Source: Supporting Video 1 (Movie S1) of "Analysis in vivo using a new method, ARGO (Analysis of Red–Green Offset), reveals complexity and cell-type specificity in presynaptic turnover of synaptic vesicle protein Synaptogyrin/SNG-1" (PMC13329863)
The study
The authors tag proteins in living C. elegans with a tandem RFP::GFP label, remove the gfp gene with a pulse of Cre, and follow the GFP/RFP ratio to measure protein turnover. They apply it mainly to a synaptic vesicle protein, SNG-1, and also to UNC-11/AP180, an endocytic adaptor.

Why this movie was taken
It is the wild-type reference in a set of three behaviour movies; the other two show an unc-11(e47) null mutant and animals carrying the ARGO-tagged unc-11 allele. Filmed here are mixed-stage wild-type (N2) C. elegans, untreated and moving freely on a nematode growth media (NGM) plate. It is a single panel, apparently plain transmitted light, with no fluorescent marker to read. Frame interval and duration are not stated. The scale bar is labelled only "200pixel"; no physical size is given. No genotype is printed in the frames; the identification rests on the caption and file order.

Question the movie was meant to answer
How do wild-type animals of different stages move and behave on the plate, as a baseline for comparison with the other two strains?

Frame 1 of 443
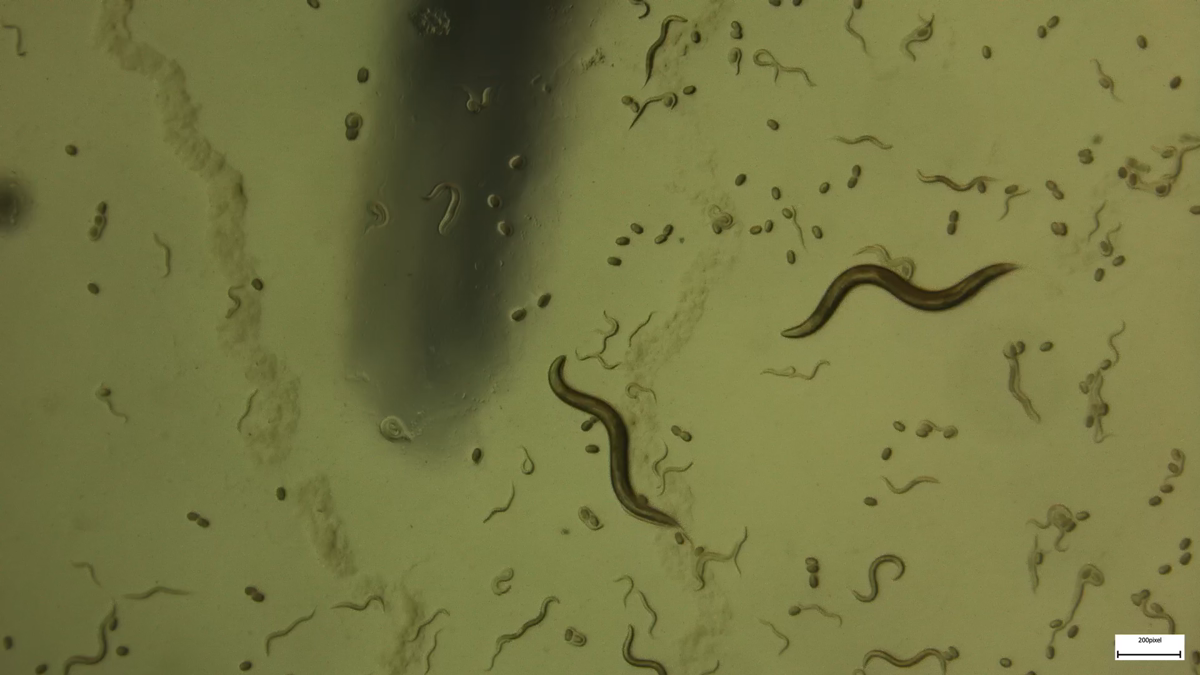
This is a self-sustaining wild-type *C. elegans* population, and its crawling is a whole-animal readout of synaptic transmission. Cholinergic motor neurons contract body-wall muscle on one side while GABAergic neurons relax the opposite side; alternating dorsal and ventral bends passed along the body push the worm over the agar as it lies on its side. Sustaining this requires motor neurons to keep recycling synaptic vesicles, which carry proteins such as SNG-1. From other work, UNC-11/AP180 helps retrieve vesicle components, notably synaptobrevin, and its loss makes worms uncoordinated. The movie supplies the normal movement against which the null mutant and tagged animals are to be compared; it cannot show protein turnover itself.

Two large animals, probably adult hermaphrodites, hold smooth S-shaped bends, the posture expected of coordinated crawling. Their finely tapered ends are probably tails, placing the blunter, paler heads at the opposite ends. Their thick bodies look dark because the granule-rich intestine, and probably the gonad, absorb and scatter light. Many slender, pale young larvae and scattered oval eggs surround them, so reproduction and hatching have been under way. Some larvae are gently sinuous and others tightly curved, but one still frame cannot separate crawling, turning and resting.

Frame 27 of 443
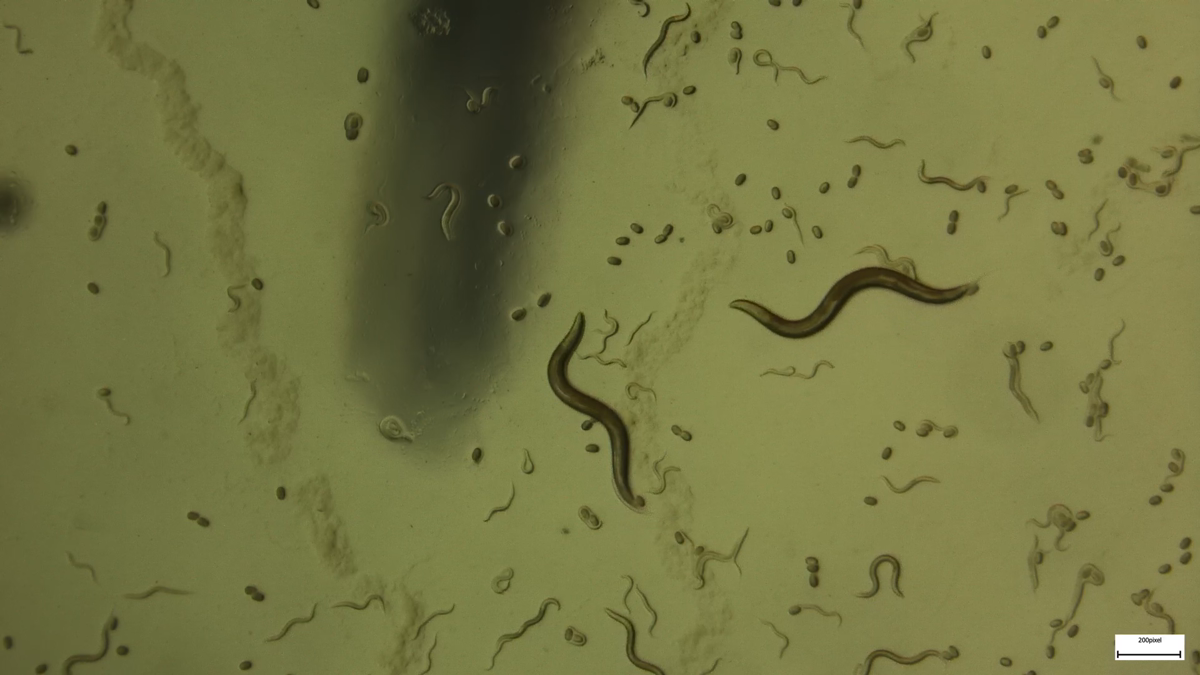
Both adults are crawling forward, passing dorsal-ventral bends from head to tail. The blunter, paler end leads in each, which supports the earlier head assignment. The right-hand adult swings its head to the opposite side, making a new bend just behind it, and the following body slides into that bend. Its bends stay nearly fixed relative to the stationary eggs, so the worm follows its own track with little slip, because agar resists sideways motion more than lengthwise gliding.

In other work, AVB interneurons drive forward crawling through B-type cholinergic motor neurons, which sense the bend ahead and pass it backward. Repeating this smoothly requires steady transmitter release along the nerve cords, probably what an unc-11 null strains.

A mid-sized larva slides around its own curve from an S into a U, and a few others advance. Many young larvae barely move; they may be resting, slow or dead, so stillness alone does not indicate a synaptic defect.

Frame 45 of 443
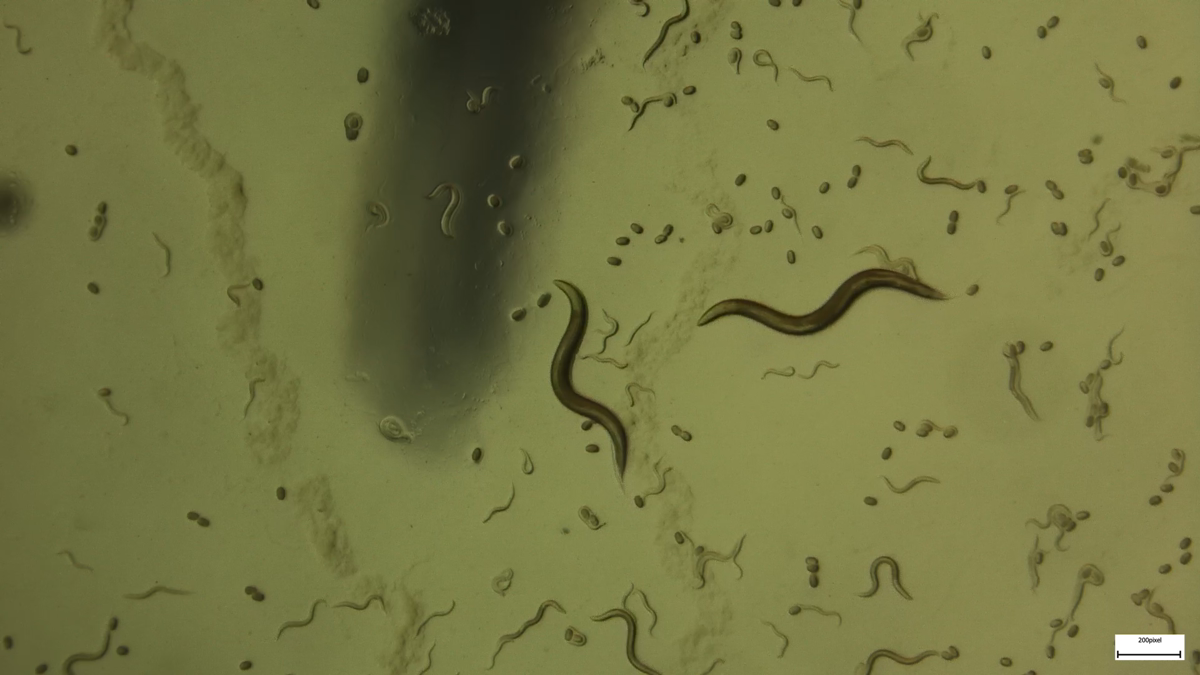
Both adults keep crawling forward, and each has started a new bend by switching its head to the opposite side. The right-hand adult's head first points one way, straightens, then curves the other way, while the bends behind it stay almost in place on the agar and the body slides through them. In other work, head motor neurons such as SMD and RMD alternate dorsal and ventral contraction of the neck muscles, and stretch-sensitive B-type neurons probably carry each bend tailward.

Each adult advances only about an eighth of its body length, without pausing or reversing. Their tails clear eggs that were already beside them; these were not laid here, since the vulva lies mid-body.

Several larger larvae also move: one at the top edge glides forward, and the U-shaped one lengthens one arm of its curve. Coordinated crawling is therefore not limited to adults, although most small larvae still barely move.

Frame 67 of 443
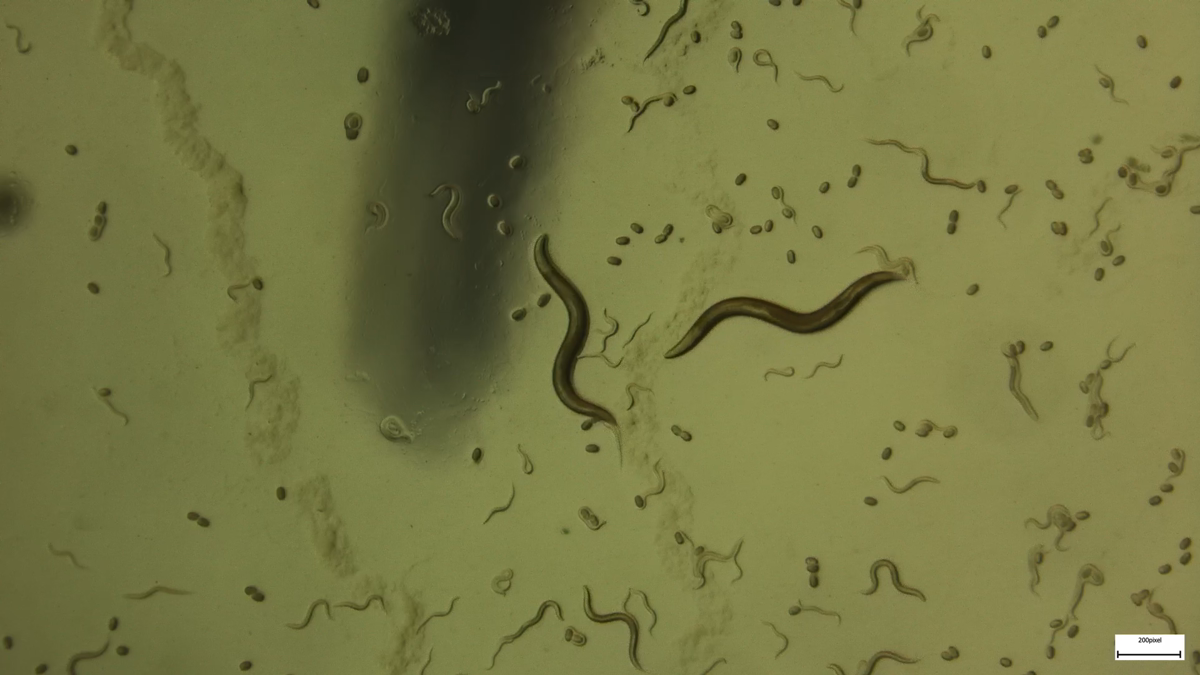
The adults keep crawling forward without reversing, and the newest bend in the right-hand adult has matured: its head curls further to the same side, deepening the bend just behind it, while the mid-body bend stays put on the agar. The left-hand adult straightens its hooked head and begins turning it the other way. GABAergic D-type neurons probably help such bends deepen by relaxing the muscle opposite each contraction.

Larvae supply more evidence of movement at other stages. The mid-sized larva below the adults advances and swings its head into a new bend, the U-shaped larva slides one arm outward, and another draws away from an egg. Several small larvae now shift or curl, so calling most nearly still understated their activity. In other work, newly hatched L1s crawl using only embryonic DA, DB and DD motor neurons, before the remaining ventral cord classes are added. If these are L1s, they are probably using that simpler circuit.

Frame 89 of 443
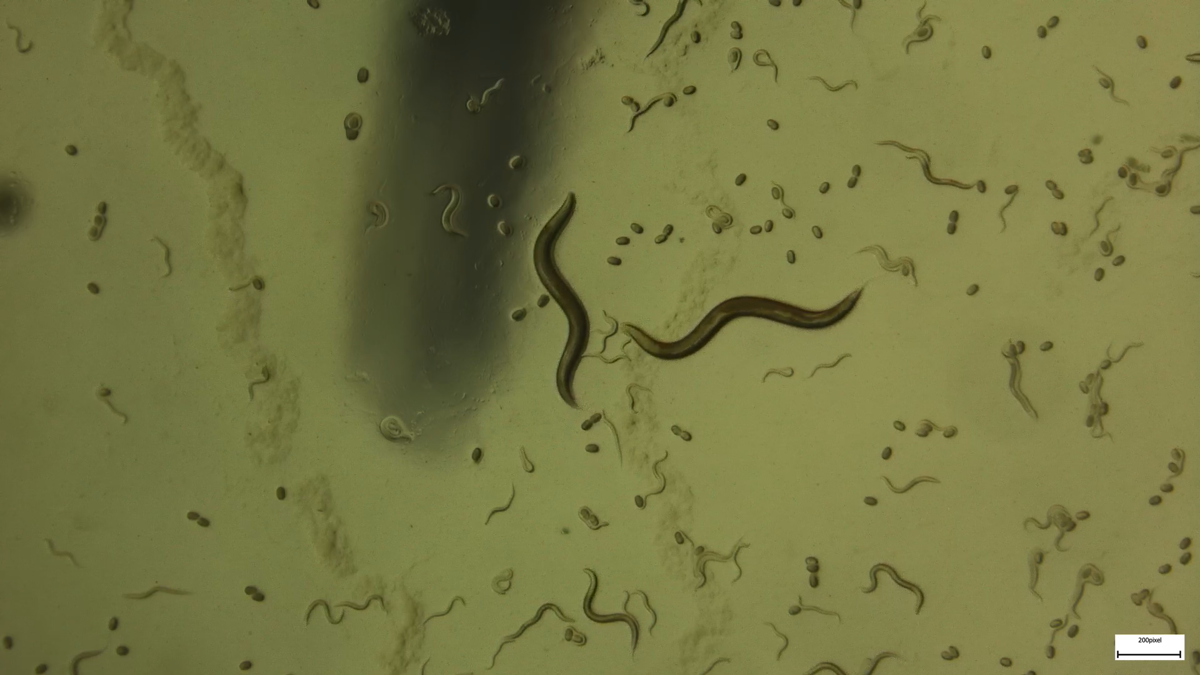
Both adults complete another forward step, each moving about a fifth of its body length and switching its head to the opposite side. The right-hand adult's head first levels, then curls the other way, leaving a fresh bend at the neck. The left-hand adult finishes unhooking and bends its neck over. Bends farther back hardly shift on the agar while each tail is drawn through them, so the wave is probably still passing cleanly between neighbouring motor neurons and muscles.

The right-hand adult's head reaches a small larva without triggering a reversal. In other work, sensory neurons such as ASH and FLP make worms back away from nose touch; here the contact may be too gentle, or glancing.

The departing adults also leave behind small larvae that had overlapped their tail tips, so part of what I took for fine tapering was separate animals. A mid-sized larva below them advances with a head swing, and another coils into tighter bends.

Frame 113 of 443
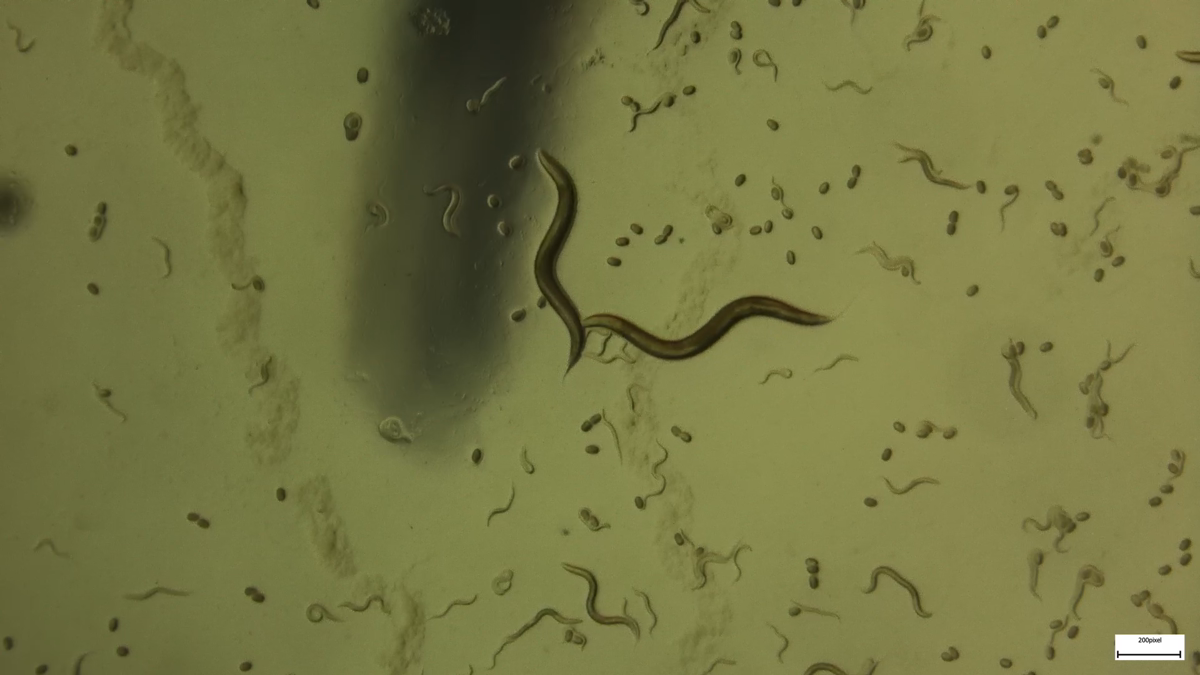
Both adults complete another half-cycle of forward crawling, and the older bends now run out at their tails. The left-hand adult swings its head to the opposite side while its tail loses one curve and takes up the next. The right-hand adult flattens its upturned tail as its head straightens and then arches over. Contraction is therefore probably still being handed along the whole nerve cord, without fading toward the tail.

The right-hand adult's head pushes past small larvae to the other adult's hind flank, apparently touching it by the end. Neither animal has reversed; any touch response may be yet to come. Its fine, whip-like tail tip travels with its body, so that taper is real and favours a hermaphrodite, since adult males have a blunt tail fan.

The mid-sized larva below swings its head over without much advance, and a slender larva near the lower edge curls one end into a tight loop. This could be a turn or a deep search bend, so tight curling alone is not a mutant trait.

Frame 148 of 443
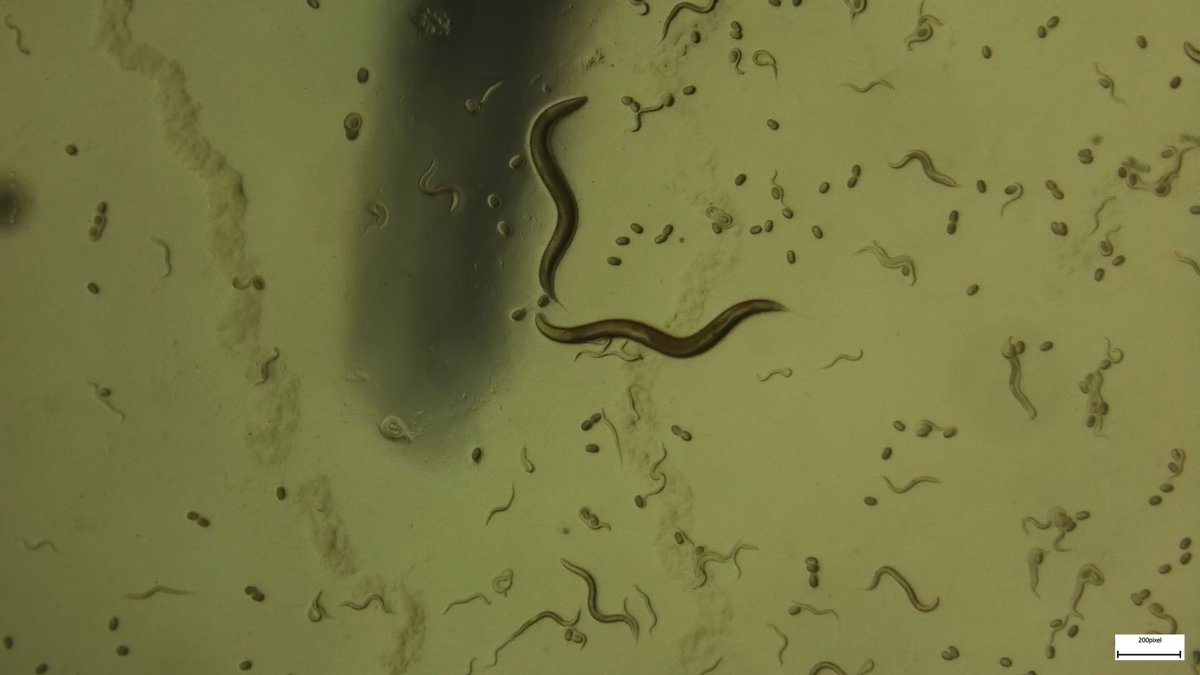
Both adults continue forward through their encounter without either reversing. The right-hand adult's head bends down along the other's tail, slips past as that tail withdraws, then straightens and starts curling the opposite way. Its own tail keeps advancing steadily, so the contact at most steers the head and does not interrupt the body wave. The forward circuit probably stayed dominant because the touch was brief and yielding, though ordinary head swinging could explain the same bend.

The left-hand adult was touched from behind. In other work, PLM touch neurons drive forward escape partly through PVC interneurons, but this worm shows no obvious burst of speed. It moves about a quarter of its body length and swings its head into a deep new bend.

The mid-sized larva beside the left-hand adult deepens its curve into an S, and a looped larva near the lower edge refolds into a narrow hairpin, so its tight curl is a changing posture. Small larvae beneath the right-hand adult also shift, but may simply be pushed.

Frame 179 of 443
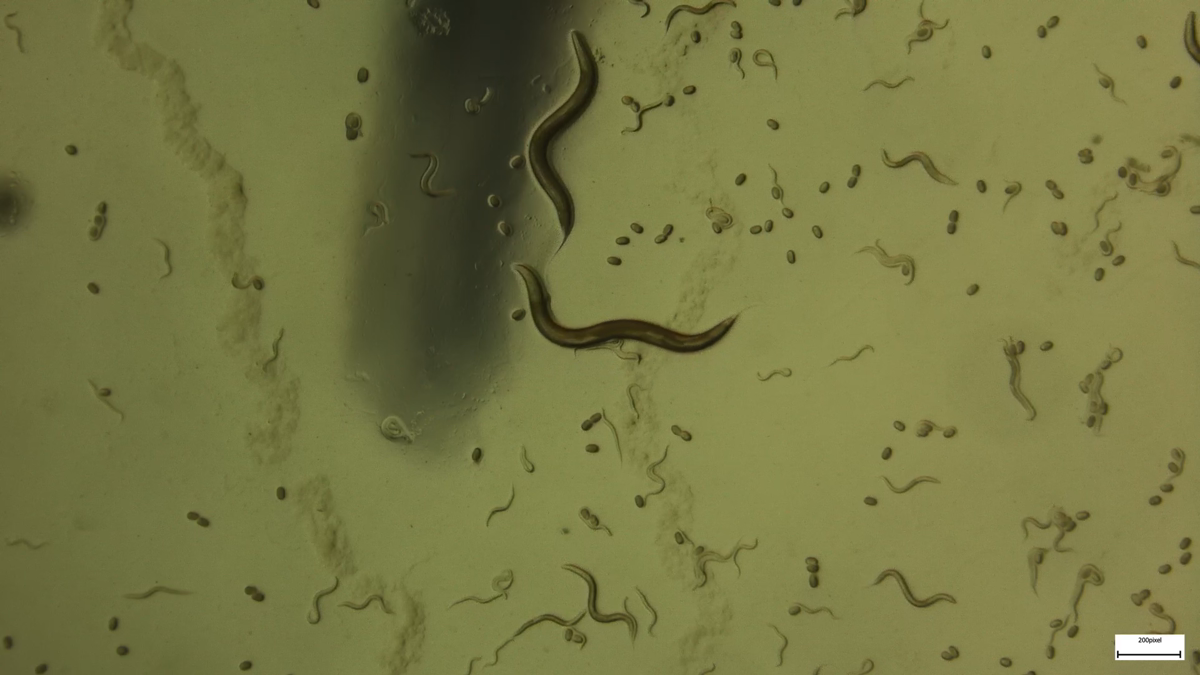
Both adults keep crawling forward, but the right-hand adult now bends sharply. Its head meets the other's withdrawing tail tip, then its neck bends almost at a right angle and its head heads off the same way as the other worm. Its body moves about a sixth of its length, much the rate it held over the previous interval, so touch did not visibly interrupt the wave passing down the body, and no reversal follows. The head stays on this side longer than in any earlier half-cycle, about 40 frames so far against 30 to 38, and is slow to unbend. A stronger, longer-held head-muscle contraction on one side, probably through neurons such as SMD, could turn an ordinary bend into a change of course. Whether touch, the other worm's groove or chance biased it is uncertain. The neck slides past an egg that stays in place.

The left-hand adult shifts by about a quarter of its length, and its head swings over to the opposite side, beginning the next bend.

The hairpin larva near the lower edge opens into a hook and a mid-sized larva uncurls from a U into an S, showing that wild-type larvae release deep bends as well as form them.

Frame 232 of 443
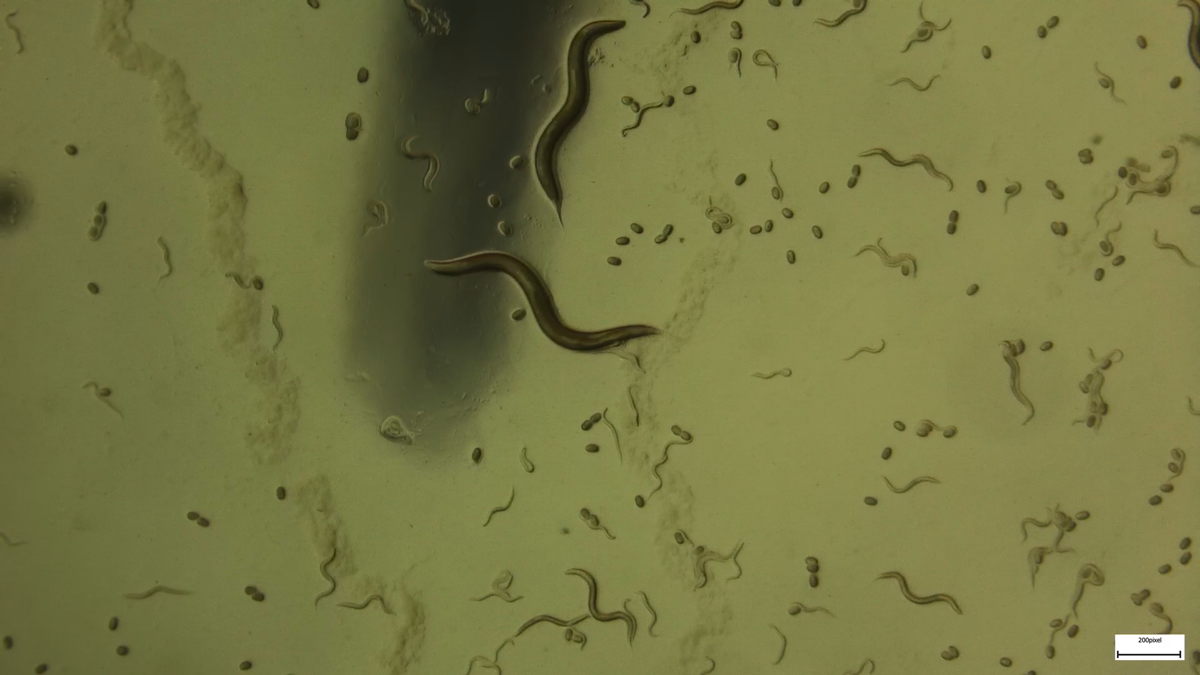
The left-hand adult nearly stops. It had been crawling at almost one body length per hundred frames, but from about frame 180 to 210 it advances only a twentieth of its length while its head slowly unbends; it then regains some speed as its head swings over nearly at right angles. It does not reverse, so the forward circuit probably lowered its drive without handing over to backward movement. In other work, dopamine neurons slow worms on bacteria; whether food causes this is unclear, and a spontaneous pause could explain it.

The right-hand adult keeps its earlier pace on average, advancing about a quarter to a third of its length, though its front end also lags until about frame 205. The bend it made at the encounter took about 64 frames to reverse, nearly twice its earlier half-cycles. Its head then arches over to the opposite side, dips and straightens, probably as the opposing neck muscles take over, while the mid-body bend stays put on the agar and the upturned tail flattens as it is drawn in. This only partly cancels the turn: its body now lies tilted toward the side the other worm took, compared with its line before they met.

A mid-sized larva to the right extends forward and one beside the left-hand adult tightens into a hook, but the paired larvae near the lower edge barely move. Activity therefore varies even among wild-type larvae.

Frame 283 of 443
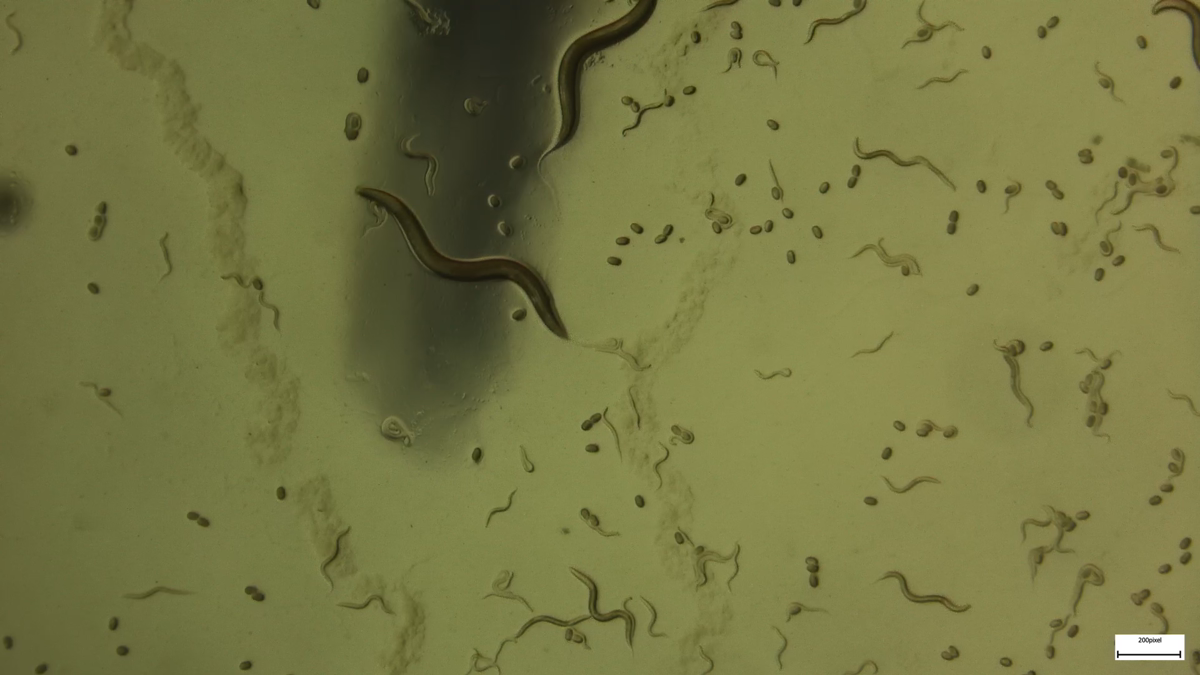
The right-hand adult completes another bend and begins the next, still crawling forward without reversing. Its head first swings toward the side the other adult is leaving by, and the neck follows into a deep bend. The head then levels back the other way, probably as opposing neck muscles take over in turn. Its tail advances steadily by about a third of a body length, a little more per frame than before. The body lies tilted still further from its line of travel before the encounter, so the turn made there is developing into a real change of course. Its head passes over a small, curled larva without retreating.

The left-hand adult has recovered from its near-stop: its tail draws forward by about a quarter of a body length, roughly twice the earlier rate, and its head leaves the field. Its slowing was therefore a pause within forward crawling, not a lasting change of state. Both tails leave faint lines that stay on the agar, so part of the thin tail end I described at frame 113 may be the groove each worm presses.

Another large worm arches in at the far corner, and several larvae straighten or reverse their curves, while the paired larvae near the lower edge again barely move.

